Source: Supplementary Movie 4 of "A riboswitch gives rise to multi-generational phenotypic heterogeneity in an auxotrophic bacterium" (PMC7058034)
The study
Lactococcus lactis cannot make methionine and must import it, through a high-affinity transporter (encoded by the met operon) or a low-affinity branched-chain amino acid permease (BcaP). The authors use fluorescent reporters, in single cells and colonies, to study how the high-affinity transporter is expressed and regulated at different methionine concentrations.

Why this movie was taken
It follows met promoter activity in single cells and their descendants. The strain is L. lactis Pmet-gfp (MG1363 background, no transporter gene deleted), in which the met promoter drives GFP; green therefore reports met operon expression. Washed cells were spotted on a thin agarose layer of chemically defined medium with low methionine (0.025 mM) and filmed at 30 °C. Single panel: green fluorescence over a greyscale transmitted-light image. Per the methods, one image every 10 min for 20 h, at 60x or 100x; no clock or scale bar is visible in the supplied frames.

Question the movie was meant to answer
When cells grow and divide at low methionine, how does met reporter signal compare between cells, and does it stay the same or change within a lineage over time?

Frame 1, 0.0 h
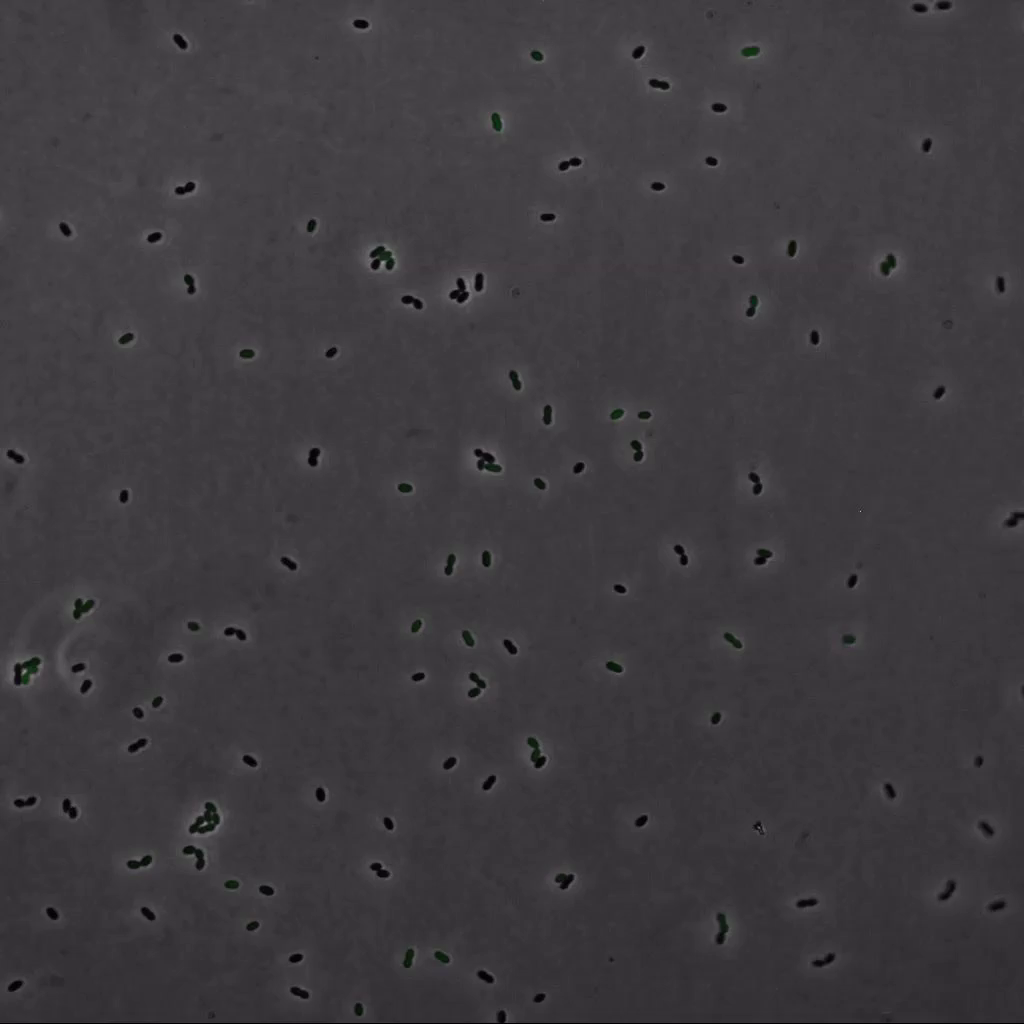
Each Lactococcus lactis cell here depends on methionine taken from the agarose medium, since it cannot make its own. Both import routes are intact: the high-affinity transporter encoded by the met operon, and BcaP, a branched-chain amino acid permease that carries methionine with low affinity. At 0.025 mM BcaP probably supplies little, so growth should lean on the high-affinity system. In related Gram-positive bacteria, methionine genes are often controlled by T-box leaders that sense uncharged tRNA, so starvation raises expression; a similar link probably operates here. GFP reports met promoter activity, but GFP is usually stable, so brightness also reflects past expression and dilution by division.

The cells are at founder stage: scattered ovoid singles, pairs and short chains, some constricted at mid-cell where they are dividing or have not yet separated. Met expression already differs between cells sharing the same medium. Most show little or no detectable GFP, while a minority range from faint to clearly fluorescent. Some touching groups are mixed, including a three-cell group with two GFP-positive cells beside a dark one, though contact does not prove kinship. Because the cells have only just been spotted, these differences were probably carried over from preculture. The film will test whether descendants keep or change their founder's state.

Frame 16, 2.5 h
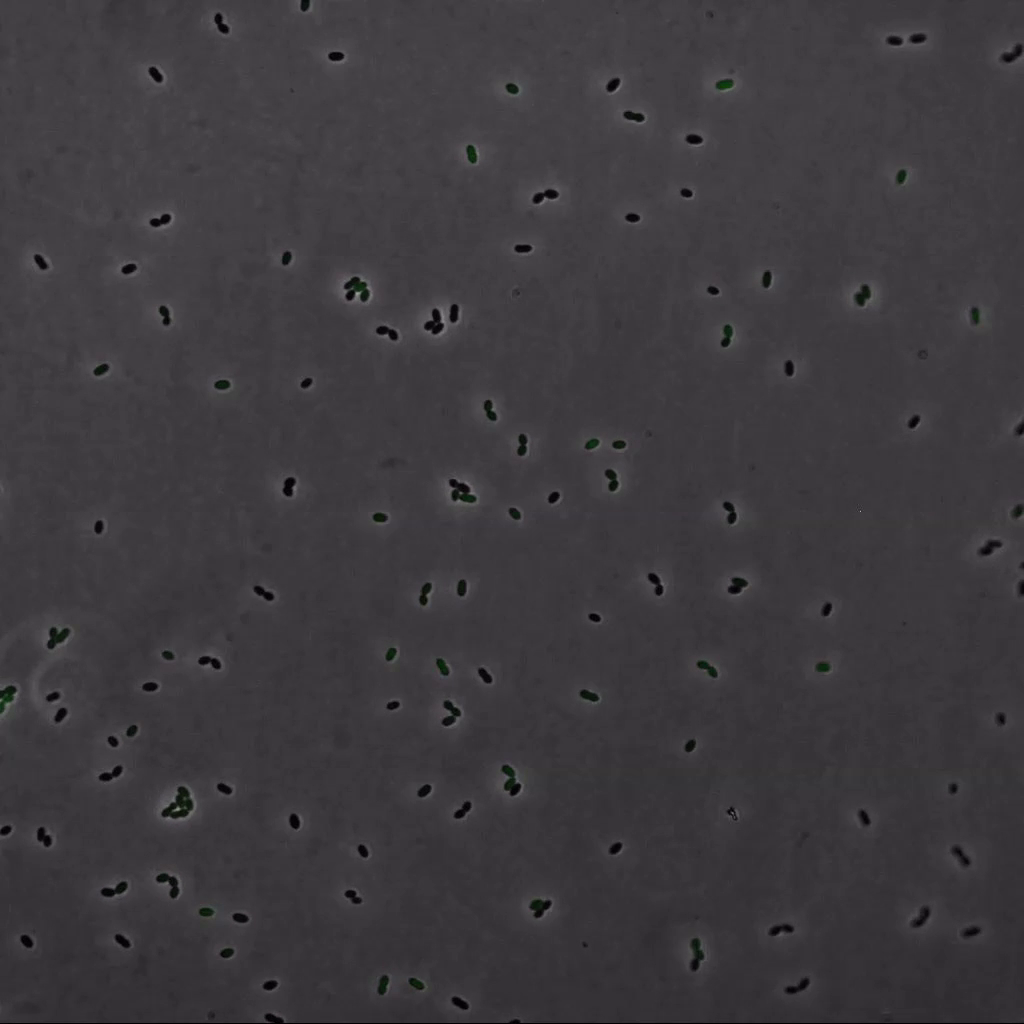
The cells are still in lag: most founders remain the same singles, pairs and small groups, with little elongation and no microcolonies after 2.5 h. A few cells deepen their mid-cell constriction and now look like pairs, probably finishing divisions already under way when they were spotted. Washing and transfer to low methionine probably forces them to rebuild amino acid pools and transport capacity before they grow.

With so little growth, GFP is barely diluted, so brightness mostly tracks production and maturation against any loss. Most dark cells stay dark and most fluorescent ones stay fluorescent, but a few change. Two isolated cells that looked dark at the start are clearly GFP-positive by about 1.3 h and remain so, and a small cluster also brightens. These cells have probably induced met expression, although GFP maturation or a change in focus could contribute. The response is therefore uneven before lineages form, and not every founder simply keeps its preculture state.

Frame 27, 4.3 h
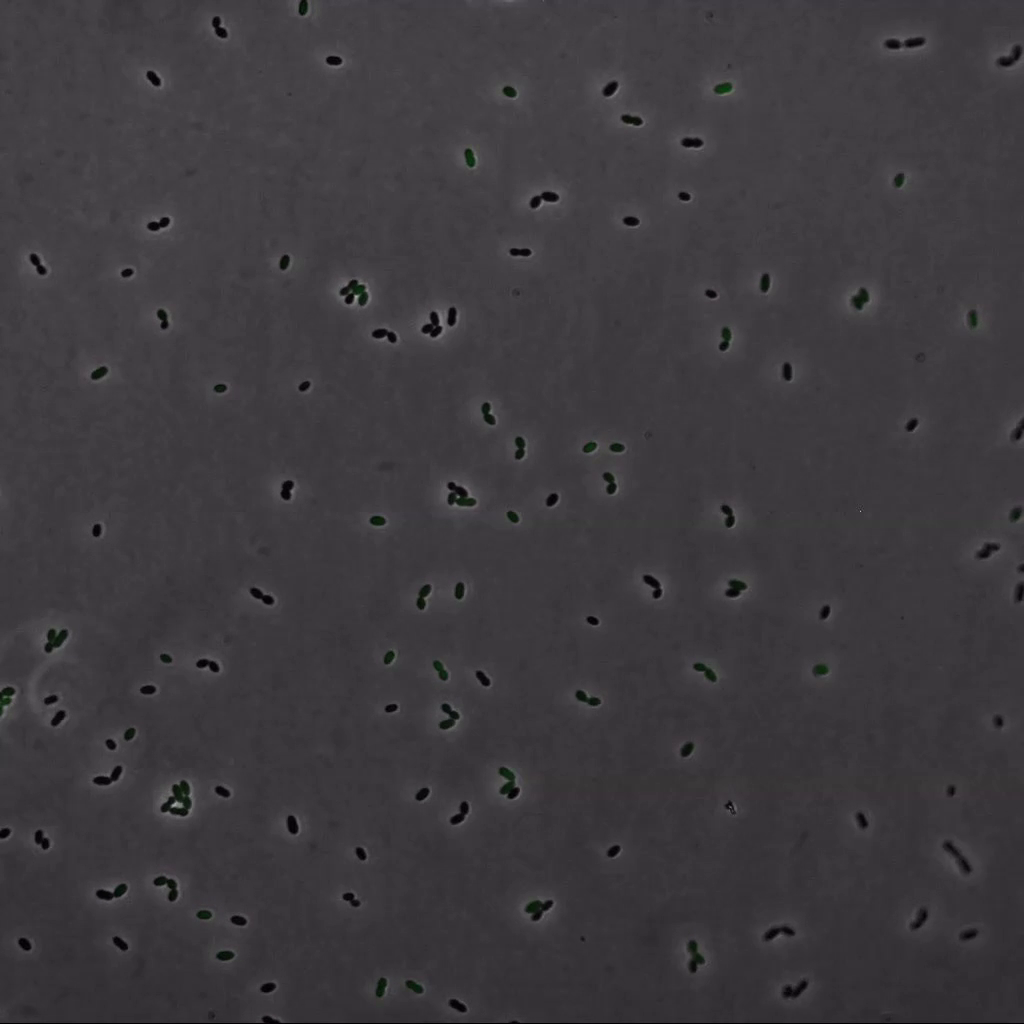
The population is still largely in lag, but a few cells are now growing, and they include both GFP-positive and GFP-dark cells. A dark single cell becomes a clear pair, and a dark chain lengthens without gaining visible signal. Some fluorescent cells also deepen their constrictions into pairs, and both halves stay GFP-positive. Detectable met reporter is therefore not needed for these first steps. The dark growers may draw on stored methionine, BcaP uptake or met expression below detection. Most founders barely change size and no microcolony has formed, so lag time varies from cell to cell.

Met expression is mostly steady in this interval. A handful of cells that were already faint brighten a little, at least two of them without dividing, while an occasional one dims; no followed dark cell becomes clearly fluorescent. In one closely spaced pair, the dimmer cell was already weakly GFP-positive and remains so beside its brighter neighbour. Modest gains in non-dividing cells could reflect continued promoter activity under low methionine or slow GFP maturation. Dark neighbours on the same medium stay dark after more than four hours, so low methionine alone does not switch on every cell, probably because their internal states differ.

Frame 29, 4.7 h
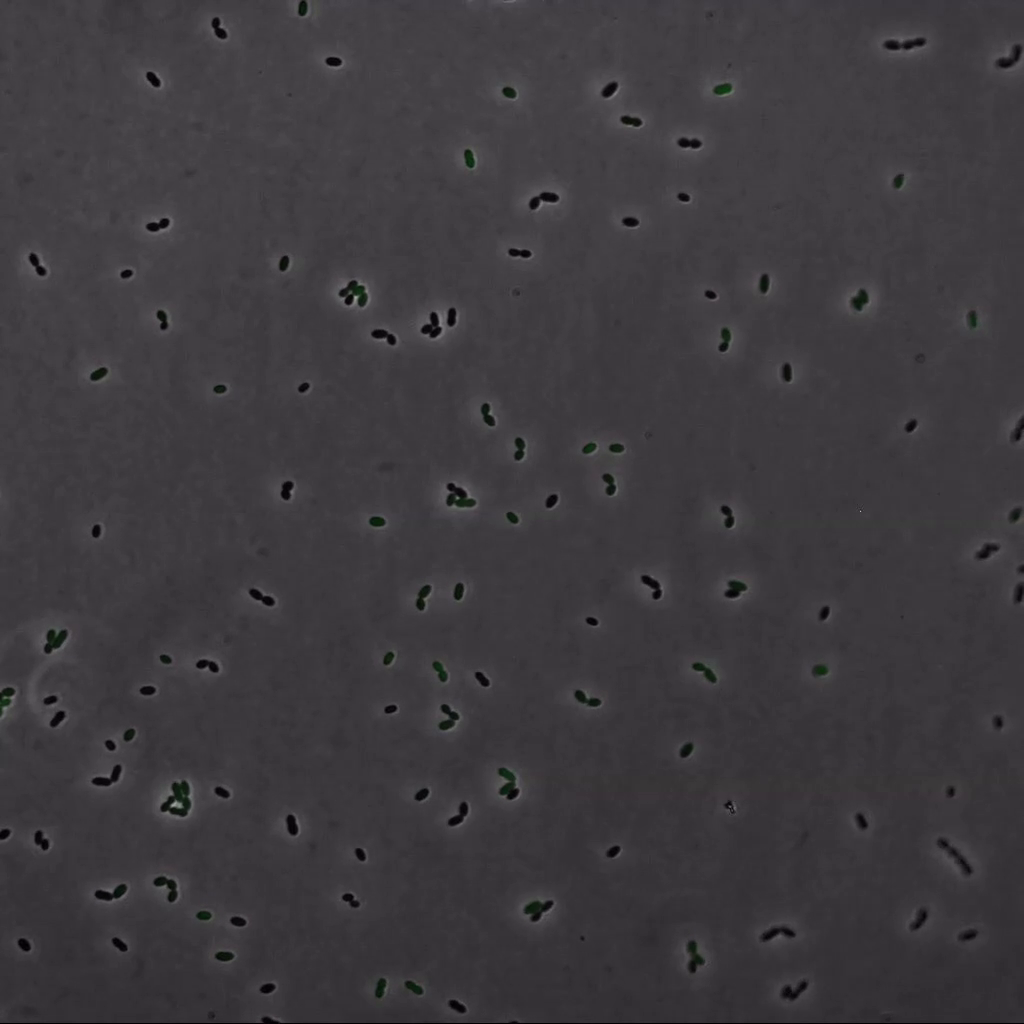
Growth remains confined to a few early starters, and these still include cells without detectable met reporter. Over these 20 minutes a GFP-dark chain lengthens visibly and its constrictions become clearer. In another dark chain, one cell develops a mid-cell constriction, so a pair now looks like three linked units. Growing, septating and staying joined is ordinary chain formation in L. lactis. These cells are evidently making protein and wall, so they must have some usable methionine, probably from reserves, BcaP or met expression too weak to see.

Most other founders, GFP-positive or dark, barely change size, so visible reporter does not by itself predict who leaves lag first. No cell convincingly switches on or off. In one touching pair, a fluorescent cell and a much darker partner keep their contrast, which suggests that expression is set within each cell rather than by local methionine alone. The interval is too short, and divisions too few, to judge inheritance.

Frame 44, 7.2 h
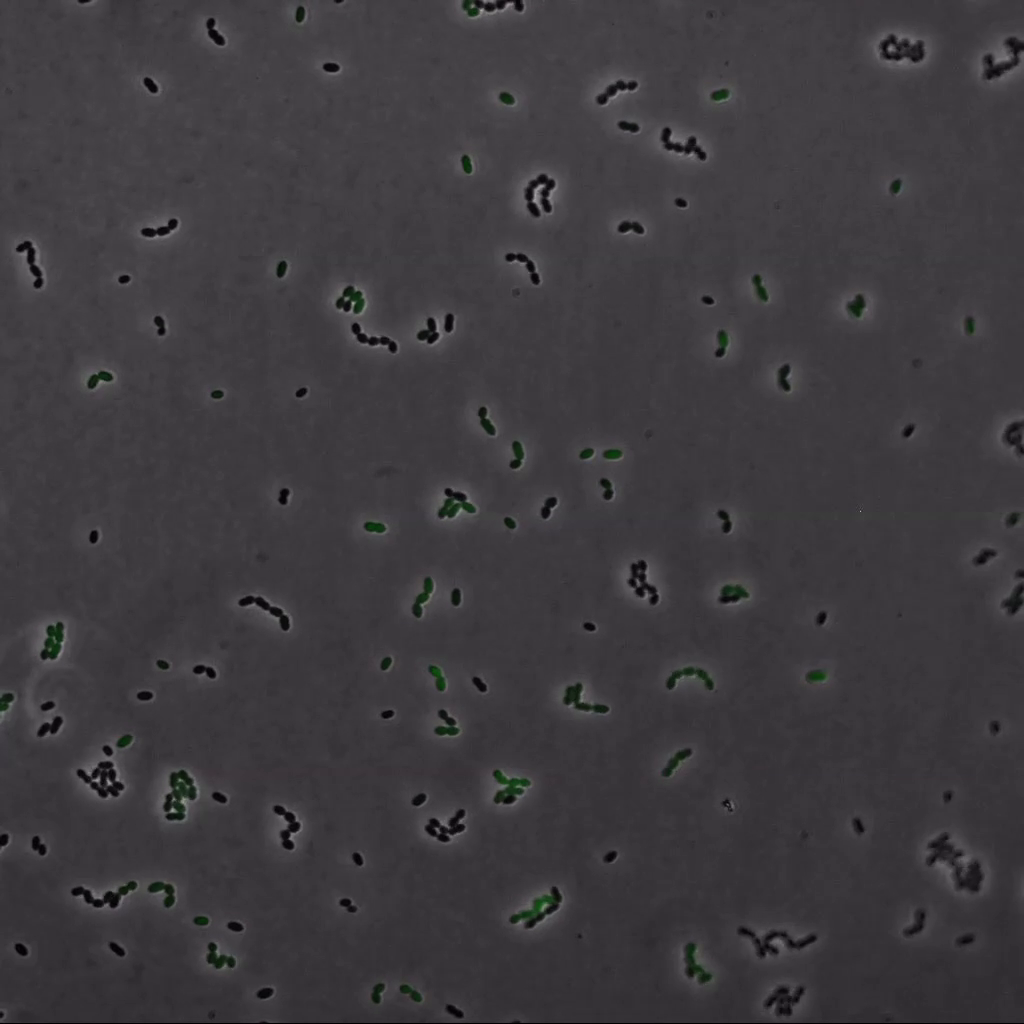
Many founders have now left lag and become short lineages, and met state mostly follows descent. Dark pairs grow into chains and clusters of about 6 to 10 cells with no visible GFP, while fluorescent founders produce fluorescent chains. One chain that began as a dark cell touching a faintly GFP-positive one is now dark at one end and fluorescent at the other, as expected if each founder's state passes to its own descendants.

GFP-positive lineages stay as bright or brighten while dividing, so they must keep making GFP faster than growth dilutes it. Dark lineages have roughly doubled twice, which makes stored methionine, suggested earlier, an unlikely main source; they are probably importing it through BcaP or transporter levels too low to detect.

Inheritance is not yet absolute: a few weakly fluorescent or dark cells brighten. Many singles, bright and dark, still have not divided, so visible met expression is neither required nor sufficient for growth.

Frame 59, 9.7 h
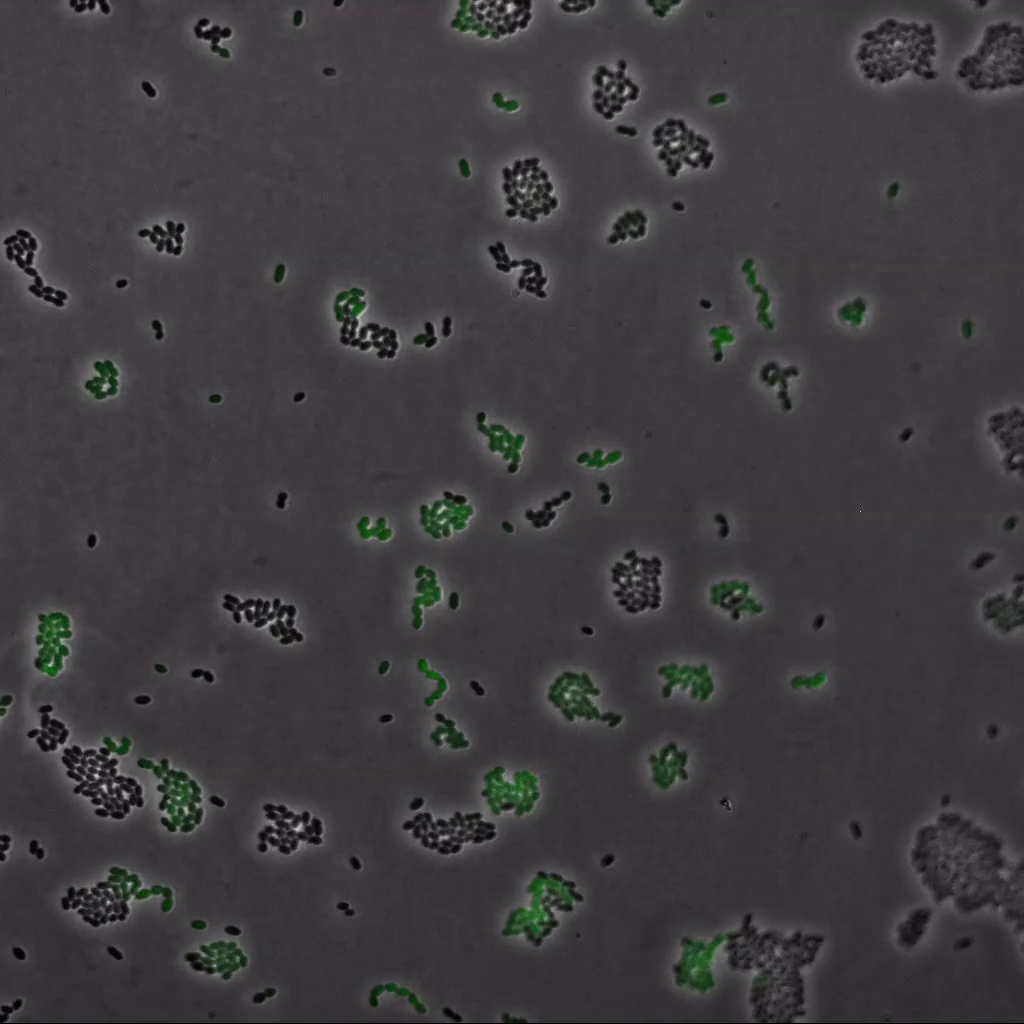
Lineages that left lag are now growing steadily into microcolonies, and daughters mostly keep their founder's met state. A dark chain of about six cells becomes a cluster of roughly 20, nearly two doublings in 2.5 h, as its chain folds and packs. Fluorescent lineages also multiply while staying bright, so their promoter must remain active to offset dilution.

The strongest test comes where lineages meet: several mixed clusters keep a dark part against a fluorescent part, although touching cells should share nearly the same methionine. That argues for an inherited internal state. A T-box, if one acts here, would not by itself erase it, because it senses uncharged tRNA inside each cell rather than methionine outside; neighbours could therefore differ if they inherit different transporter levels, methionine pools or regulators.

Inheritance is still leaky. At about 8.2 h the end cell of a small dark chain near the top edge turns fluorescent, and by 9.7 h two fluorescent cells sit beside their dark kin. A few faintly fluorescent cells also appear within a dark cluster near the bottom edge, apart from the nearest bright lineage. Such rare events look like switches from dark to expressing. Some bright founders have only just begun chains, while many singles of both states remain undivided.

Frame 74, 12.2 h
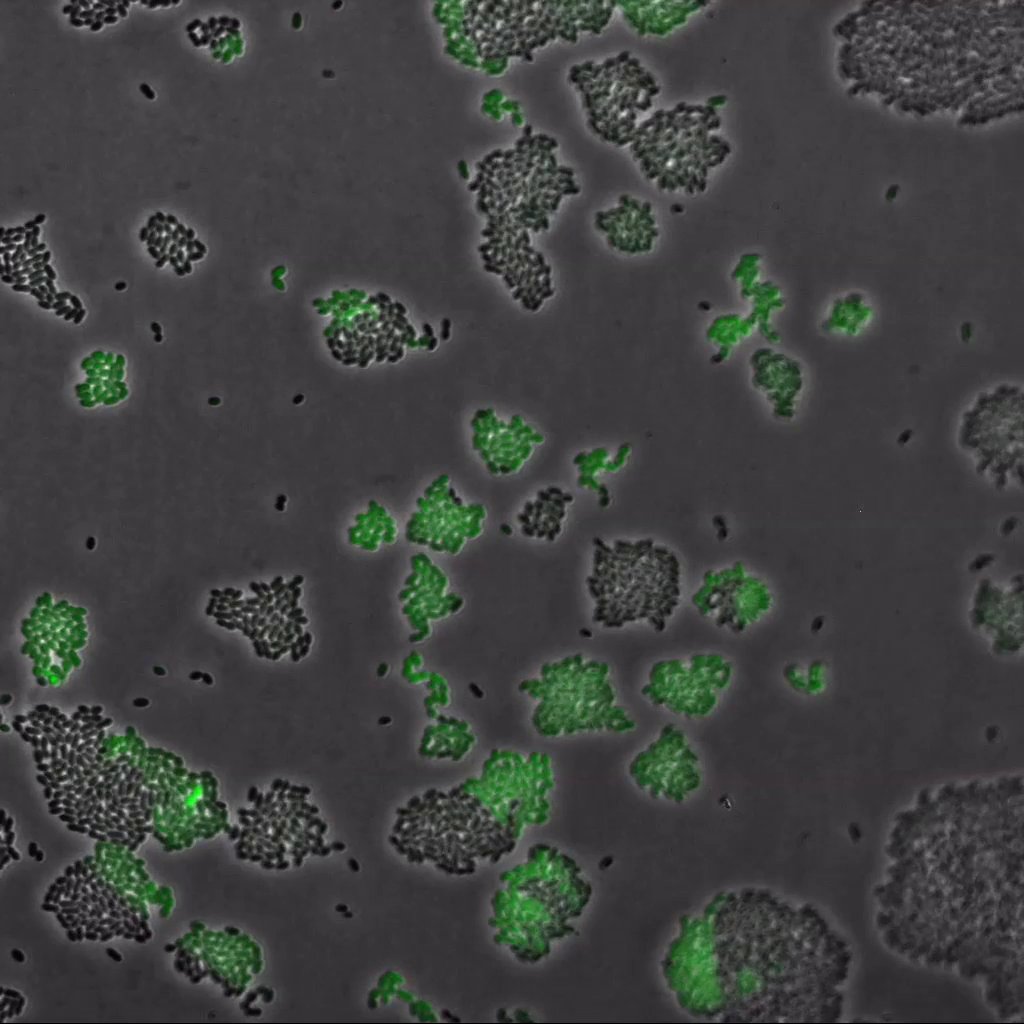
Microcolonies of both states expand and merge, yet each lineage largely keeps its met expression. Dark and fluorescent colonies alike more than double in area, and until about 11.3 h both double roughly every 1.5 to 1.7 h, so the dark state carries no obvious growth penalty. Where colonies fuse, the boundary between fluorescent and dark kin stays sharp.

The system then changes phase. Growth slows sharply after about 11.3 h, and at the same time fluorescent lineages, whose brightness had been roughly steady, nearly double their signal by 12.2 h. Many dark colonies take on a first faint trace from about 11.8 h. Undivided GFP-positive singles do not brighten, which argues against a lamp or display change. The colonies have probably drawn methionine down far enough to limit growth and raise met expression: in liquid culture the yield of this bacterium rises with methionine between about 0.004 and 0.125 mM, so methionine limits growth in this range (PMC7375092). Yet the largest dark colonies, which should deplete their surroundings most, stay dark, so local starvation is not the sole switch.

The top-edge group that gained fluorescent cells now holds a cluster of them, and the patch within the dark colony near the bottom has also grown, so a rare switch to "on" is itself inherited. A few dim colonies have intermediate signal, so expression is not strictly two-level. Many singles remain undivided.

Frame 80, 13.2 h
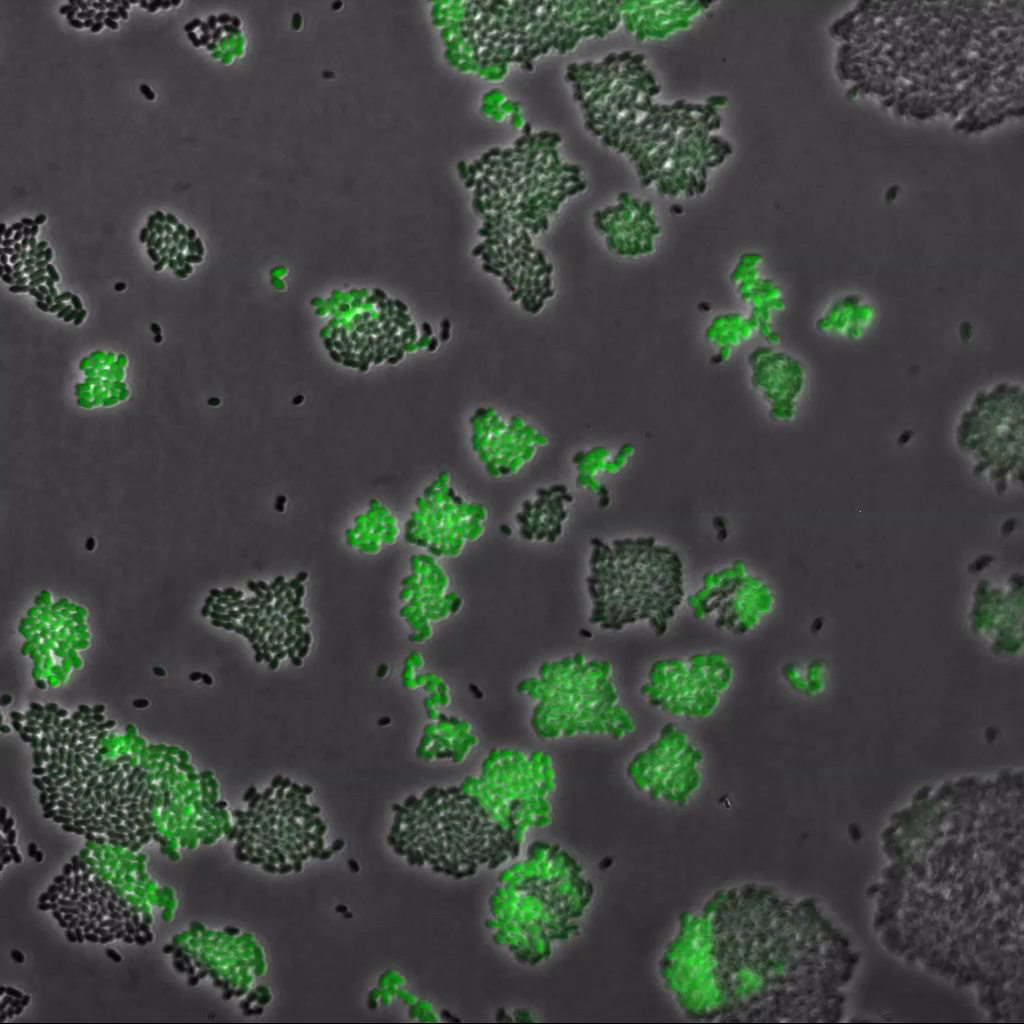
Growth has nearly stalled while met reporter keeps rising, so the microcolonies have probably entered nutrient limitation, with methionine a likely but unproven cause. Most colonies expand by only about 10% over this hour, although two dark neighbours close the narrow gap between them. Fluorescent lineages brighten steadily by a further 60 to 75%. Reduced dilution cannot explain this: signal accumulates per unit cell area about three times as fast as during steady growth before 11 h. Met promoters have therefore probably become more active, with faster GFP maturation a possible contributor.

The formerly dark lineages respond too. Many, including colonies well away from bright ones, deepen their faint, widespread signal roughly threefold. That suggests weak met induction throughout these lineages rather than rare switching. Undivided dark singles and most of the largest colonies stay largely dark, and a few faint singles dim, so a uniform illumination or display change is unlikely.

Founder-dependent contrast nevertheless persists where lineages touch. Starvation therefore probably adds a shared, graded response to the inherited difference without erasing it.

